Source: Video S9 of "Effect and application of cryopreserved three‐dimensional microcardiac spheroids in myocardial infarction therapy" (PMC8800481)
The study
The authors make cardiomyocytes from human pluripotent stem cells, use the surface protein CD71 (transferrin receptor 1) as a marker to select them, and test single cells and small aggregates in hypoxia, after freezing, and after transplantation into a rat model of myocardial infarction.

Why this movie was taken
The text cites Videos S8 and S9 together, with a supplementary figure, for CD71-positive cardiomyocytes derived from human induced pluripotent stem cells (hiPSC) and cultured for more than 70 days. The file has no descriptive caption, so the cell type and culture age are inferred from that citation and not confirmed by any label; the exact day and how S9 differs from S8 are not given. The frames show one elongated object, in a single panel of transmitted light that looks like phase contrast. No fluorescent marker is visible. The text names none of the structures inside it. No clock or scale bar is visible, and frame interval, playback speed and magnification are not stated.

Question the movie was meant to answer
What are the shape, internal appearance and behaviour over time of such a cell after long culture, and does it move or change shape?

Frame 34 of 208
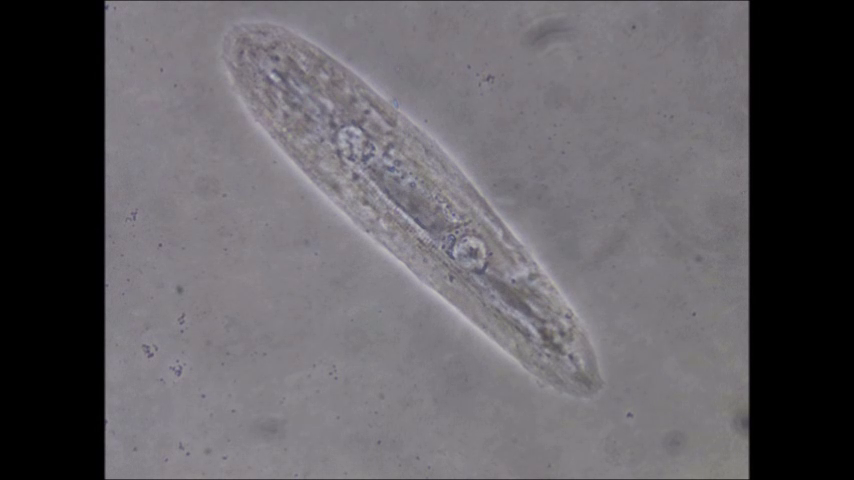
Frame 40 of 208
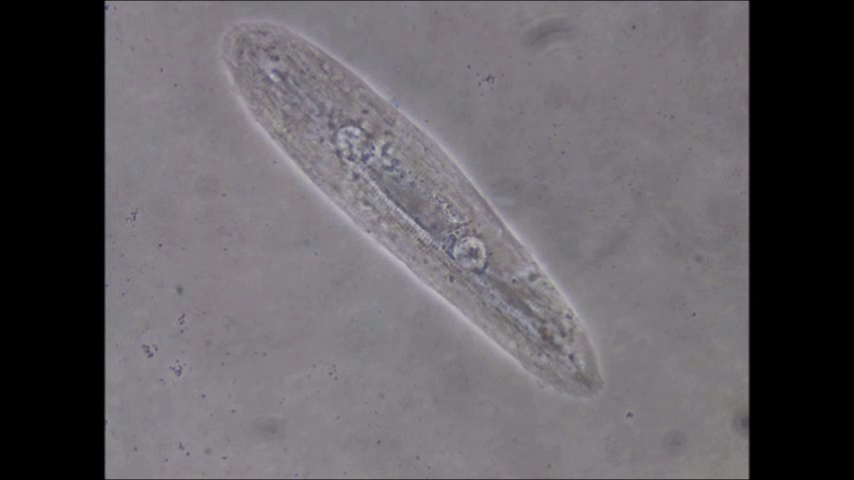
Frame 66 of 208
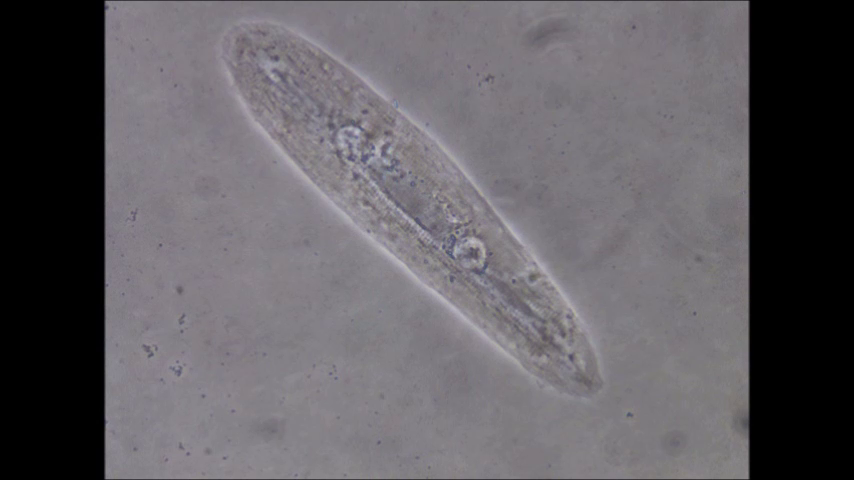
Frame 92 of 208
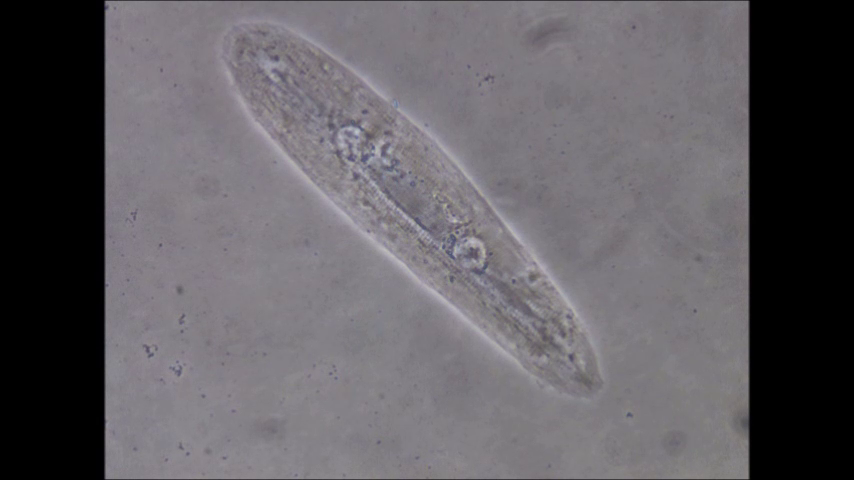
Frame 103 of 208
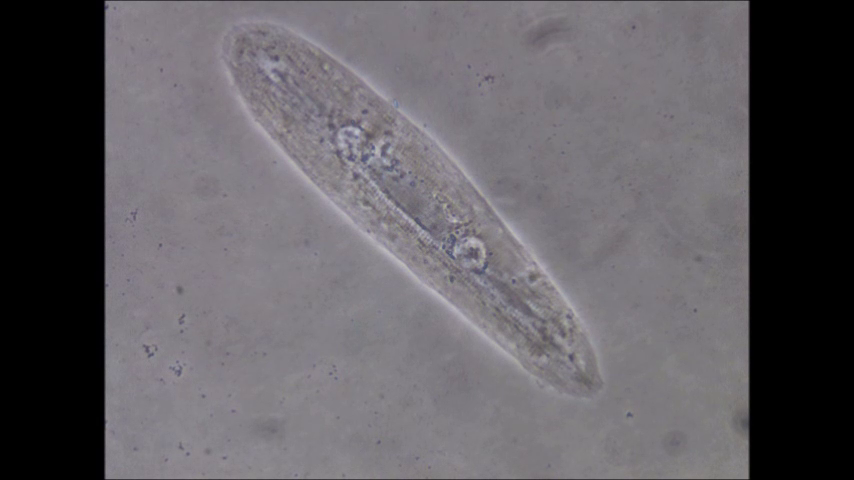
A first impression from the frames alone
The middle of the cell relaxes first and is stretched past rest while the ends still contract, in all three beats. Seen: cross-bands return beside the dark-centred body at about frames 29, 110 and 191, while the end streaks are still strong. The spacing of the two bodies then exceeds rest by about 1% (frames 31-33, 112-117, 194-195) before recovering. Known: sarcomeres in series with fixed ends can exchange length when some lose force earlier. Inference: calcium removal or force loss is spatially ordered inside one cell, with the perinuclear middle yielding before the ends. The same order in three beats suggests a fixed regional property, such as SERCA density, myofibril number or local stiffness, rather than random sarcomere competition. The background does not mention it.

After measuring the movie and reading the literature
Part of a heart cell stretches while others shorten
In three of three beats of one cultured human heart muscle cell, a zone beside one rounded body stretches past its resting length while zones towards both ends are shortened; the middle as a whole does not clearly relax first, and the cause was not tested.

The decisive tests cannot be run on this file: no calcium, force, Z-disc or depth signal, and only one cell. What can be measured is motion in three beats, each caught in about 6-7 distinct pictures.

Half of the first reader's observation survives. The spacing of the two rounded bodies shortens, then exceeds rest by about 0.7, 0.45 and 1.1% in three of three beats, against background scatter of about 0.1%. It is much the same in three colour channels. As it appears, the zone 150-210 px from the upper-left tip is 1.1-1.3 px longer than rest, while 50-150 px is 2.3-2.7 px shorter and 370-450 px is 0.7-1.1 px shorter. These signs hold in three of three beats and in every strip across the cell. The lower-right end is stretched first and shortens late, also in three of three.

'The middle relaxes first' is not confirmed. Bands beside the dark-centred body fade early and only partly return at the frames named, but bands about 30 px away on the same ridge are faintest late, in three of three beats. In the full-width window a central segment is still short when the upper-left end has let go.

My finer map also has failures. On the ridge side that central segment is late in only one of three beats, and the early shortening beside the dark-centred body is seen in one of three. Away from the ridge the body overshoot appears in two of three. An upper-left late overshoot is not secure, and the 50-450 px span shortens by about 0.7%, so length exchange is not exact. Match scores are poor near 110 px.

I favour zones of unequal force pulling on one another in series (about 75%), with shear, body rotation and optical change adding to it. Earlier perinuclear calcium removal is weakened, not excluded. Five of seven segments recur between beats (r 0.87-0.99), two do not. I did not run the comparison that separates a fixed pattern from a random one, so SERCA, myofibril number or stiffness are all untested guesses.

None of five other movies opened is a usable test. The source text read, Figure 1 and supplement passages report no regional motion; Figure S2, which shows these cells, could not be opened.

The nearest paper opened, PMC13574337, already shows hiPSC cardiomyocyte sarcomeres in a tug-of-war, elongating past rest late in contraction. Only the zone scale and its recurrence in one cell are left, so I score it low.

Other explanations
(1) Earlier calcium removal in the perinuclear middle. For: part of the middle lengthens while the ends are short, 3 of 3. Against: ridge bands at 230-265 px are faintest late, 3 of 3, and 210-250 px is late-shortened in the full window. But that last point fails on the ridge side in 2 of 3 beats, so this rival is weakened, not excluded. About 15%.
(2) Optical effect of thickening or focus change. For: texture changes strongly, match scores fall to about 0.3-0.4 near the upper-left end, and the two sides disagree in several segments. Band visibility also depends on focus. Against: both bodies keep scores of at least 0.85, the overshoot is the same in three channels and stable over template sizes, and the background is still. Focus was not tracked. About 15% as main cause.
(3) Rotation or sliding of the rounded bodies. For: body 1 moves sideways 0.5-1 px and the overshoot is side-dependent. Against: the 150-210 px stretch is positive in all strips. Contributes.
(4) Codec or repeated frames. For: many repeats, a compression transient at 118-119. Against: recurs in 3 beats sampled at different phases, rest scatter of hundredths of a pixel. Under 5%.
(5) Random sarcomere competition. Against: five segments recur. Not excluded for the other two; three beats are too few.

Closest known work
Nearest: PMC13574337 (opened, passages), Haertter et al., eLife. SAME: hiPSC cardiomyocyte sarcomeres in series compete in a tug-of-war; individual sarcomeres elongate well beyond rest, often at the end of contraction; heterogeneity becomes increasingly static on stiffer gels. DIFFERENT: single labelled sarcomeres, 20-35-day cells, 1362 cells. Left as new here: only the zone scale (40-80 px, about 10-20 bands) and its recurrence in 3 beats of one unlabelled cell, said to be over 70 days old by citation.
PMC3984432 (opened, passages): label-free sector tracking of 13 single hiPSC cardiomyocytes; says they do not beat uniformly. The passages read report no stretch past rest.
PMC9013801 (not opened, search abstract only): contraction-dependent sarcomere-length variability within guinea-pig myocytes.

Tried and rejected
Incremental frame-to-frame displacement was dropped for closure errors up to 0.6 px after a beat. Region-wise pixel change gives no clean middle-before-ends order: 200-350 px peaks early, 150-200 px late, 300-350 px twice. Band power at 20-60 px along the ridge is inconsistent (little loss in beat 3). Band spacing (period about 4 px) is too coarse for sarcomere strain. Block tracking gave only border artefacts in S3 and too few samples per beat in S8. After review: withdrawn the claim that total length is conserved (the 50-450 px span shortens by about 0.7%), the claim that both tips are almost fixed, and the claim that the upper-left end securely overshoots.

